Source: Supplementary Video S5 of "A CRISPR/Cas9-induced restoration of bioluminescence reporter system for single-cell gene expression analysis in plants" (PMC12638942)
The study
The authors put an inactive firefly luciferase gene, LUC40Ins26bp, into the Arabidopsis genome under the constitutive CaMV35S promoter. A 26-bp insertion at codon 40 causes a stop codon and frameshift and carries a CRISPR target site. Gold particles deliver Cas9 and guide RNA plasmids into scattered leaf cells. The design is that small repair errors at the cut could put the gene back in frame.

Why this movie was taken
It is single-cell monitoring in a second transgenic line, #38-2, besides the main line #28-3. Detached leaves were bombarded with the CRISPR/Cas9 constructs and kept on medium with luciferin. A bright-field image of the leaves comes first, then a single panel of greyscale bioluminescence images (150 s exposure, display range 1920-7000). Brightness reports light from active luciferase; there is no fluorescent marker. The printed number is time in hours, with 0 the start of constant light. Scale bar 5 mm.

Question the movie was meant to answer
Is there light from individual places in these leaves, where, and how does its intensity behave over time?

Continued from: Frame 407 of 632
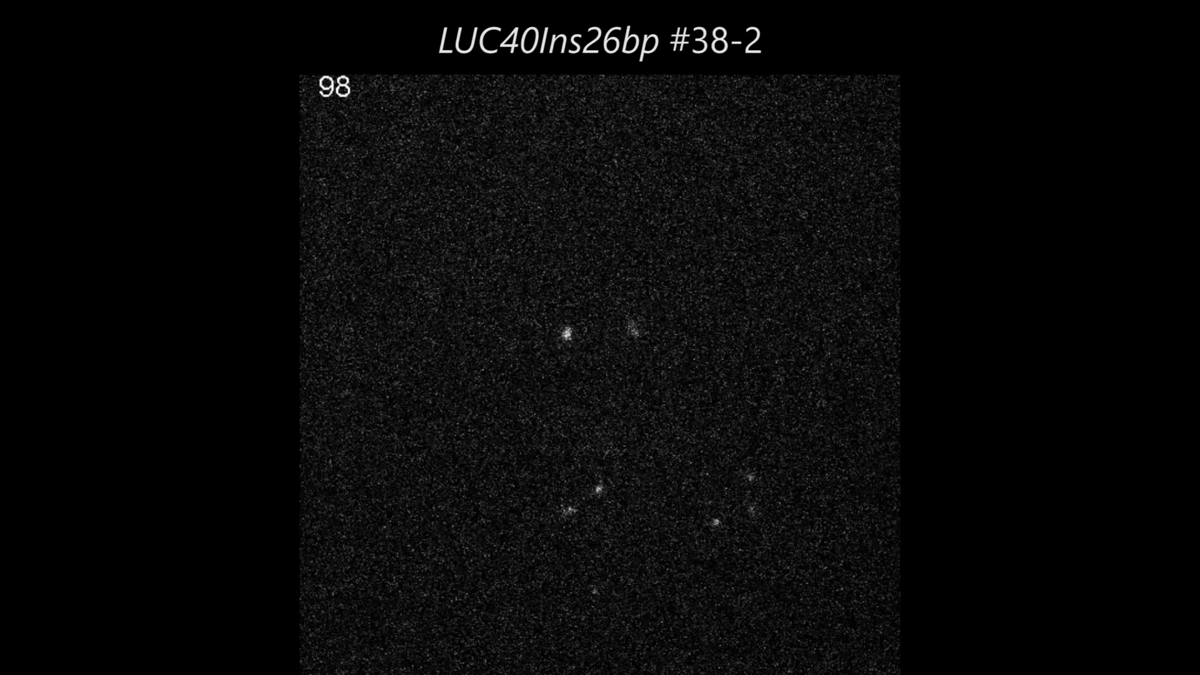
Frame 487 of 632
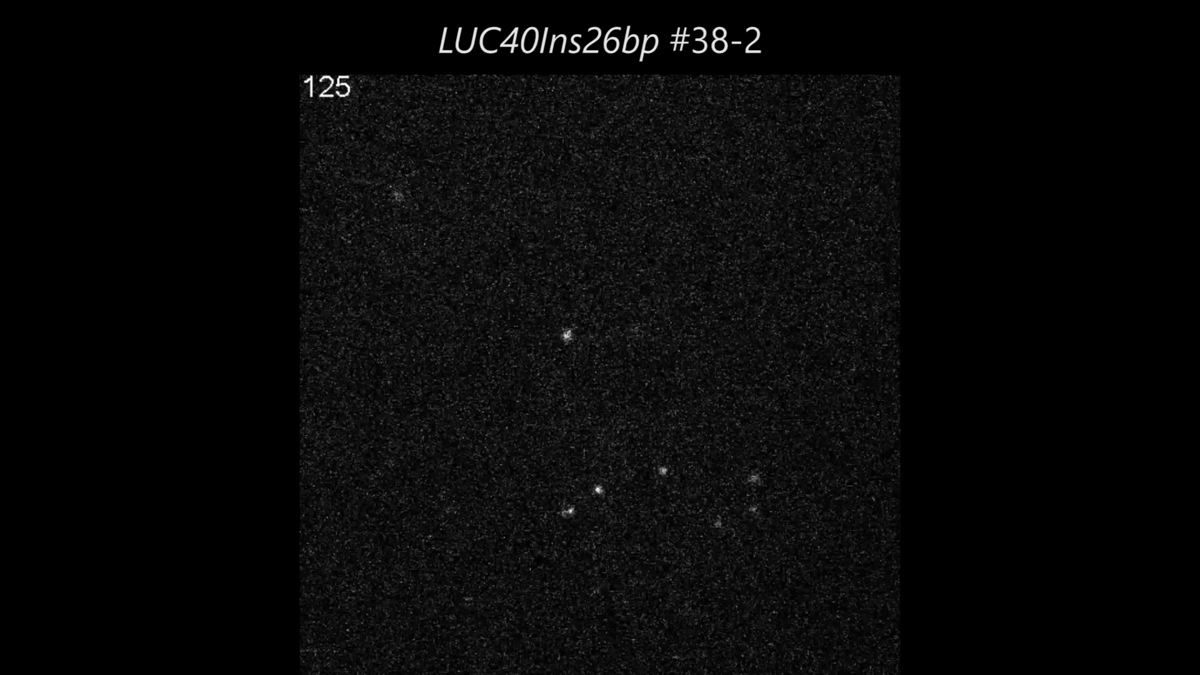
Two more places start making detectable luciferase, taking activity to parts of the leaves that had been dark. One, in the lower leaf between its two existing groups, emerges at about 108 to 112 h, is strong by 115 h and persists. The other, at the edge of the upper leaf on the same side as the near-margin place but much closer to the tip, emerges at 112 to 116 h and keeps rising to 125 h. A third, very faint source arises from about 120 h between the first of these and the older blade place. Appearing this late fits slow enzyme build-up or a late repair.

The brighter upper-leaf place loses more than 60% of its light from 100 h to a trough at 111 h and recovers by about 120 h. This low comes about 22 h after the shallow one near 88 h. The sixth place, the pair beside it and the older blade place also run low around 108 to 113 h and recover, so several places in both leaves share this trough. Partly aligned cell clocks could do that, or a common change in temperature or substrate; the new sources rise through it, so detection has not simply failed. The midrib place declines to about half its 98 h output, while the isolated eighth place keeps its faint, steady light.

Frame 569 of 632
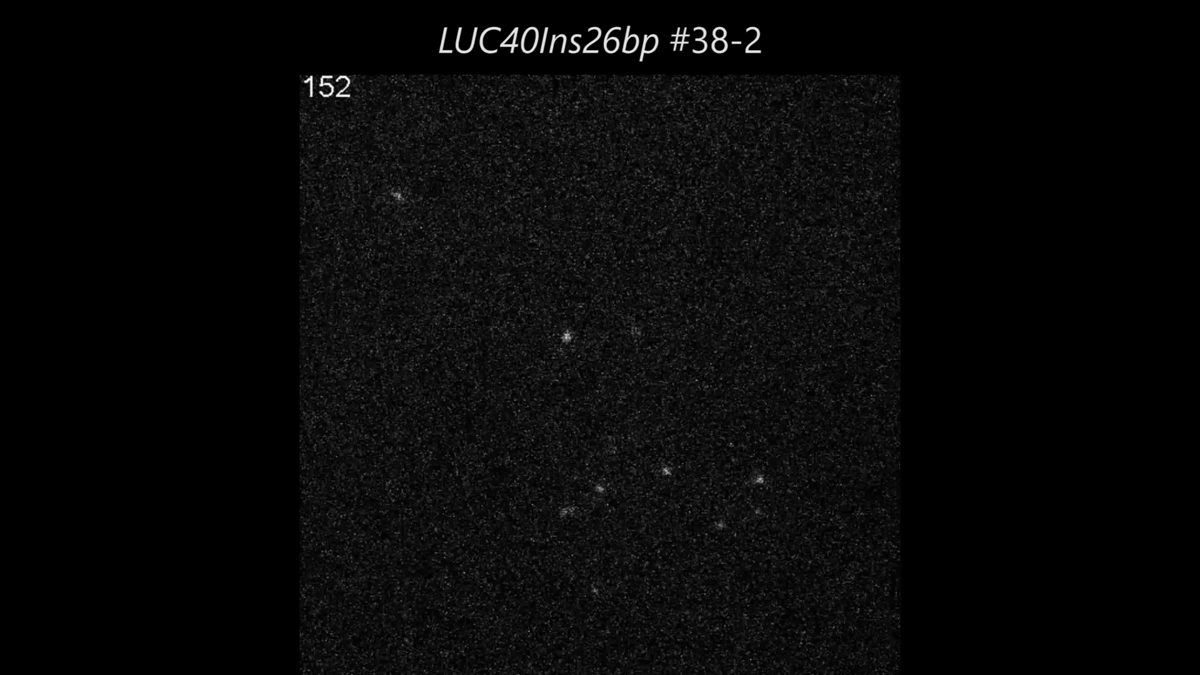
The luciferase-active cells keep emitting, and their outputs still rise and fall with only partial agreement. The brighter upper-leaf place dims modestly to about 133 h, peaks near 145 h and weakens again by 152 h. The 133 h low follows the 111 h trough by about 22 h, and the older blade place of the lower leaf dips and recovers with it, strengthening the circadian case. Its midrib partner stays at a low level without recovery, and light there now comes as much from the extension as from the original source, so at least one cell there is still alive.

The sixth place loses about half its light after 128 h, and the pair beside it more than half after 131 h. In the seventh's group, the source that appeared at 80 h halves by about 142 h but is the group's brightest by 152 h. The late source between the groups likewise halves by 142 h and recovers. Loose clock coupling or local luciferin and ATP supply could explain this disunity.

The late upper-leaf edge place and the isolated eighth place persist, supporting lasting sources, as does the very faint source near the blade place. Sources move apart by 1 to 2% in both leaves, so both blades have probably expanded or flattened slightly.

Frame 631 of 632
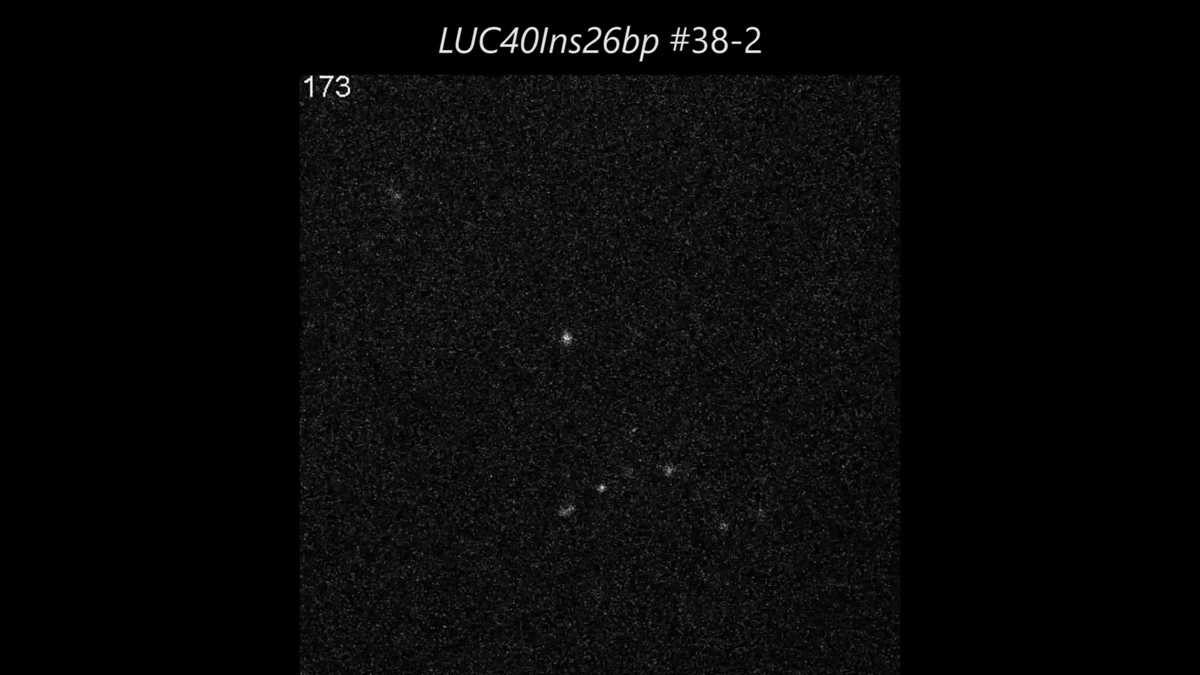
The active places still emit scattered light, only partly in step, 173 h into constant light. The brighter upper-leaf place recovers from its 152 h low, peaks near 160 h and eases by 173 h. With lows near 45, 66, 88, 111, 133 and 152 h, its swings in luciferase output recur about every 22 h, a rhythm expected of a free-running clock though not proof of one. Its partner beside the midrib persists as a faint trace at roughly a tenth of its early output.

In the seventh's group, the source brightest at 152 h falls by 155 h and fades further to a trace by 173 h, while the pair beside the sixth gains about half and the sixth itself stays level. The source between the groups peaks near 160 h, halves and partly recovers. Given earlier recoveries, such falls need not mean cell death.

Two new sources appear late in the lower leaf: one between the sixth and the source between the groups from about 166 h, and one nearer the leaf base from about 170 h. They were followed for too few hours to call lasting.

Persistent light from fixed, isolated places fits stable frame-restoring edits in rare cells of line #38-2; sequencing would be needed to confirm them.

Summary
In line #38-2, leaf cells carry a 35S-driven luciferase gene disabled by a frameshift and stop codon. In cells hit by gold particles, Cas9 can cut the gene, and an indel that restores the frame would permit lasting enzyme production. Light then depends on enzyme synthesis and turnover, luciferin, ATP and oxygen.

By 12 h before constant light, five places in two leaves emitted light while other tissue stayed dark. The start of constant light brought no clear shared change, but the three older lower-leaf places fell together by about half between 10 and 20 h. A sixth place, in the lower leaf, emerged at 21 to 23 h, and a seventh and a faint isolated eighth by 37 to 45 h. Neighbours of older places followed at about 66 to 80 h, sources between the lower-leaf groups and at the upper leaf's distal edge at 108 to 116 h, and two more in the last hours. The upper-leaf place near the margin swung about every 22 h and was still strong at 173 h, while its partner beside the midrib declined to a trace.

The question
The movie answers clearly that light comes from isolated places. Five show at -1 h (frame 109): two in the basal half of the upper leaf and three scattered in the lower leaf. Later frames (203, 407, 631) show at least eight added sources, mostly in the lower leaf. A diffuse glow in the lower leaf's petiole resembles weak leaf light in the authors' controls and is probably not editing.

It answers partly how intensity behaves. Places switch on over hours at different times, then persist for days while rising and falling; none of the early five goes fully dark. One place is clearly rhythmic near 22 h; two lower-leaf places show weaker daily swings roughly in step with it, and the rest have no reliable daily cycle. Scattered light prevents proof that each place is one cell. Without sequencing, editing is inferred from the design. The authors' control movie supports target dependence, since guide RNA alone or Cas9 alone gives no comparable lasting point sources, but the nonsense-guide panel has two or three faint ones, so an occasional background source is possible.

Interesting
First, the near-margin upper-leaf place had lows near 45, 66, 88, 111, 133 and 152 h in constant light. This fits a free-running clock acting on 35S-driven luciferase; in duckweed such rhythms match luminescence efficiency better than enzyme amount (PMC12235419). I am fairly confident of the rhythm, less of its cause. Repeating it in clock mutants, and with luciferases of different stability, would test it.

Second, new sources appeared up to a week later, several beside older ones. Late repair and slow enzyme accumulation both fit; clustering could reflect particle spread. The late appearance is secure, the cause is not. Co-bombarding an intact luciferase of another emission colour and sequencing the target over time would separate delivery and expression from repair.

Third, two of the five original places faded strongly without vanishing: the one beside the upper leaf's midrib to roughly a tenth and the one toward the lower leaf's tip to about a quarter of early output, although edits should be permanent. Loss of some cells in a cluster, transgene silencing or low substrate could explain this. The decline is clear, its cause is not. Viability staining, transcript imaging and fresh luciferin would distinguish these.

